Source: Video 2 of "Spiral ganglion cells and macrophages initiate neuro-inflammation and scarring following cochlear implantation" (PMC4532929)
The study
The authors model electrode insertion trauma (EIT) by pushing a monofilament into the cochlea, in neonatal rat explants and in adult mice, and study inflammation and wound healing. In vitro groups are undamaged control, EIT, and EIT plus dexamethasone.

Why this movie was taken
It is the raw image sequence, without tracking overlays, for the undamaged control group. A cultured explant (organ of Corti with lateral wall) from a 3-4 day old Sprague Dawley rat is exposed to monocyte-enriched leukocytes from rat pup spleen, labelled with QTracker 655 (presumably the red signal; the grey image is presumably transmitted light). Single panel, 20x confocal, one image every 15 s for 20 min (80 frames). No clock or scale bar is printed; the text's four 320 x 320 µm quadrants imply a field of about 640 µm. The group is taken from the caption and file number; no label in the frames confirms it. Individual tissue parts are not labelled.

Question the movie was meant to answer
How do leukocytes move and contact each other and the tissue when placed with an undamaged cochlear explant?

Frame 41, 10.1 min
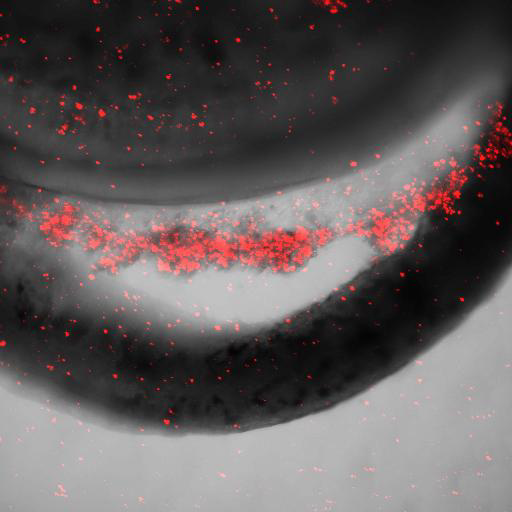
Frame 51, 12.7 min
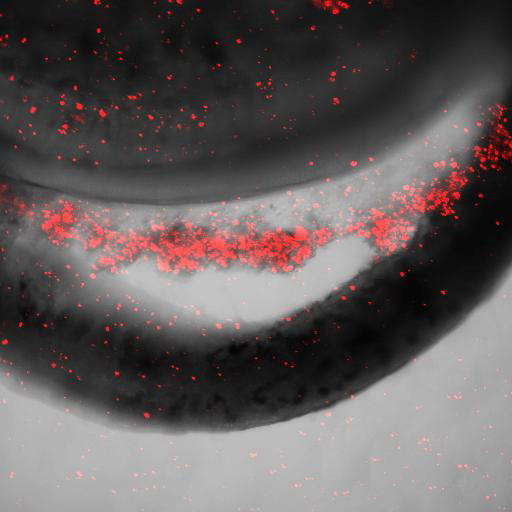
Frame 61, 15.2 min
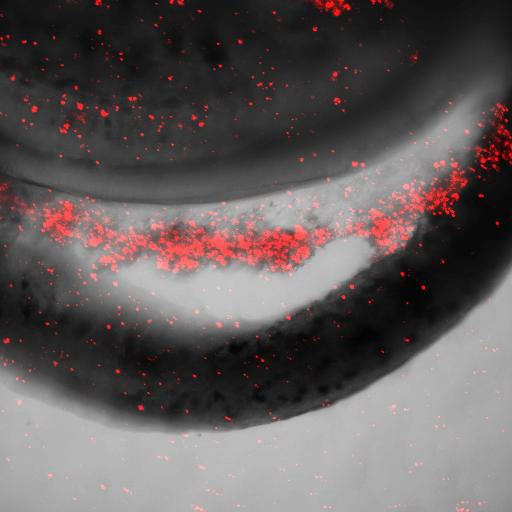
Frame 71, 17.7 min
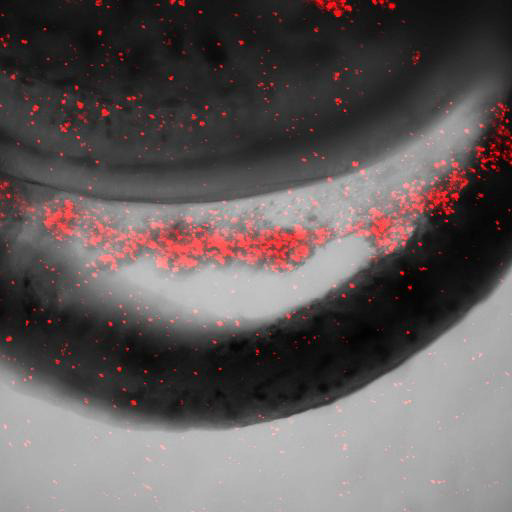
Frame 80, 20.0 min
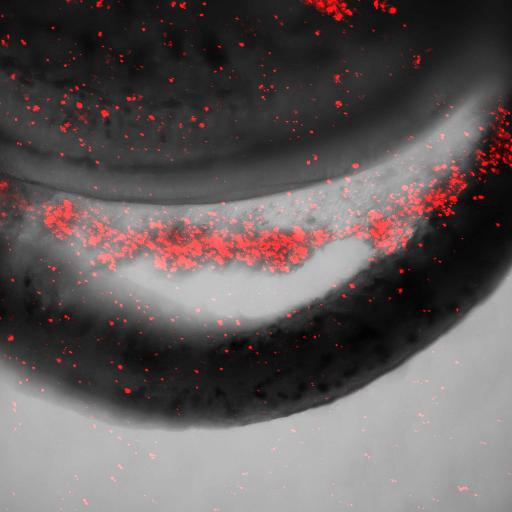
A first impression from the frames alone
The clump creeps irregularly and turns inward against part of the tissue's motion. Frames: after 10.1 min it first moves mostly along the margin, then increasingly inward, with pauses and bursts. Over the whole period it travels about 60 µm, and its along-margin movement is opposite to that of a nearby settled leukocyte. Thus the tissue does not simply carry it. Inference: active movement of one or more attached cells, repeated breaking of weak bonds under flow, or a curved eddy could produce the turn. Its path no longer matches the two signals on the opposite flank, but separate streamlines can differ.

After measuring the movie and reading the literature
Landed leukocyte slides haltingly downstream over cochlear tissue
One large labelled leukocyte, or a tight clump, creeps about 60 µm in ten minutes over the edge of a cultured cochlea, nearly stopping and restarting, while its path bends from the tissue edge into the direction of the steady fluid current there; being pushed by the current with sticky contact fits best, but crawling was not ruled out.

The first reader saw a labelled clump inside the outer edge of an undamaged cochlear explant creep and turn inward against part of the tissue's motion. For this one spot that is real. From frame 41 to 80 it travels 62 µm. Nearby settled spots move right and inward, so along the edge the tissue goes the other way, while it supplies about 28% of the inward travel. With tissue removed it still covers 61 µm and its speed goes from 12.5 to 1.7 and back to about 7 µm/min; the slowest part is close to noise. It may be one large cell, not a clump.

Whether it moves itself cannot be settled here: there is no still-medium, bead or inhibitor control, no height and no membrane detail. What can be measured is the fluid. Small labelled particles stream past this place at about 2 µm/s at about 121°, unchanged through the fast, slow and restarted phases. In the bath to the right the stream runs left and bends inward at the tissue. The clump first moves along the edge (173°, edge tangent 174-176°) and ends at 125°, the current's heading; its sideways motion across the current shrinks from 13.9 to 1.3 px per seven frames, and 35 of 39 steps go downstream. It moves at about 1-10% of the current's speed.

My best account is a landed leukocyte pushed by the current, guided first by the edge and braked by uneven contact, about 62% likely. Guidance and adhesion are inferred. Against it: the early heading is about 50° off the current, the slow phase points back along the edge, and the near-stop and restart occur with no change in current. Active crawling remains at about 28%; the speed overlaps reported monocyte crawling.

Other spots do not prove a rule. Of 21 slow creepers in three movies, 13 lie within 35° of the estimated flow, but only three estimates are reliable: two agree, including the clump itself, and one is 94° off. In the dexamethasone movie one spot brakes from 13.6 to about 0.3 µm/min and stays put; the injury movie has no clear case. The curved path occurs once.

The source paper pools trajectories and contacts in Figures 1 and 2; in the passages read it mentions neither this event nor any flow correction. Jerky, bond-braked downstream motion is well known. A modest caution follows by inference: a 2 µm/s current in this movie could enter uncorrected motility measures.

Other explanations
Active crawling, biased downstream: about 28%. For: speed 1.7-12.5 µm/min overlaps reported monocyte crawling of about 9-10 µm/min; heading up to 50° off the flow early; restart under steady current; another slow spot moves 94° off a reliable flow estimate. Against: 35 of 39 steps downstream, final heading equals the flow, the early heading equals the edge tangent, compact outline with no visible protrusion (resolution too poor to exclude one). Following an edge is also something crawling cells do, so the tangent match is not decisive.

Suspended in a slow eddy or near-wall layer: about 6%. Against: particles in the same place and optical section pass at about 2 µm/s in one steady direction. Height not measured.

Tissue carriage or drift: about 1%. Tissue moves the other way along the margin and supplies about 28% of the inward motion only.

Identity swap or codec artefact: about 3%. Continuous bright spot with steady area from frame 37.

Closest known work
Nearest: PMC8230032 (opened, passages), a review of leukocytes propelled by flow and slowed by bonds and tethers, with jerky speed and sudden speed-up when a tether breaks. Same: stop-start downstream motion. Differs: neutrophils in vessels or flow chambers, known receptors. Left as new: only that one spot does something similar at a cochlear explant edge in an uncontrolled bath current, mechanism untested.

PMC13299323 (opened, passages): monocyte rolling and arrest on cell monolayers at 1 dyn/cm2, CD44-hyaluronan. Differs: controlled flow, receptors blocked.

PMC8485030 (opened, passages): patrolling monocytes crawl about 9-10 µm/min, independent of flow direction in microvessels, with the flow in large vessels. Same speed range; differs: inside vessels.

PMC10503216 (opened, passages): crawling neutrophils go with or against flow 50:50 in controls; here downstream.

PMC10651737 (abstract only): upstream leukocyte migration; not seen here.

PMC10218374 (opened, keyword passages): macrophages in mouse cochlear explants; no live migration in the passages returned.

PMC4532929 (source, opened): same experiment, event not reported.

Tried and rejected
My first report said Video6 spots creep within 2-17° of the local flow; withdrawn, because all its flow peaks are unreliable (mostly at the search floor of 10 px/frame or with scattered direction). A population alignment claim is also dropped (medians 24° main, 40° Video6; 3 of 21 reliable). Opposite or sideways tracks: at (111,321) main, -94°, reliable; at (381,153) main, -73°, and six in Video4 and Video6 beyond 75°, all unreliable. Whole-window grey correlation gave near-zero drift because fixed shading dominates; replaced by block matching and settled spots. Short-window flow was noisy, one window giving a wrong rightward peak; early flow without masking gave near-zero peaks. Slack flow as cause of the pause: rejected. Step autocorrelation and MSD do not separate crawling from drag. Lack of creepers in Video4 is not tied to injury: one movie, other geometry.

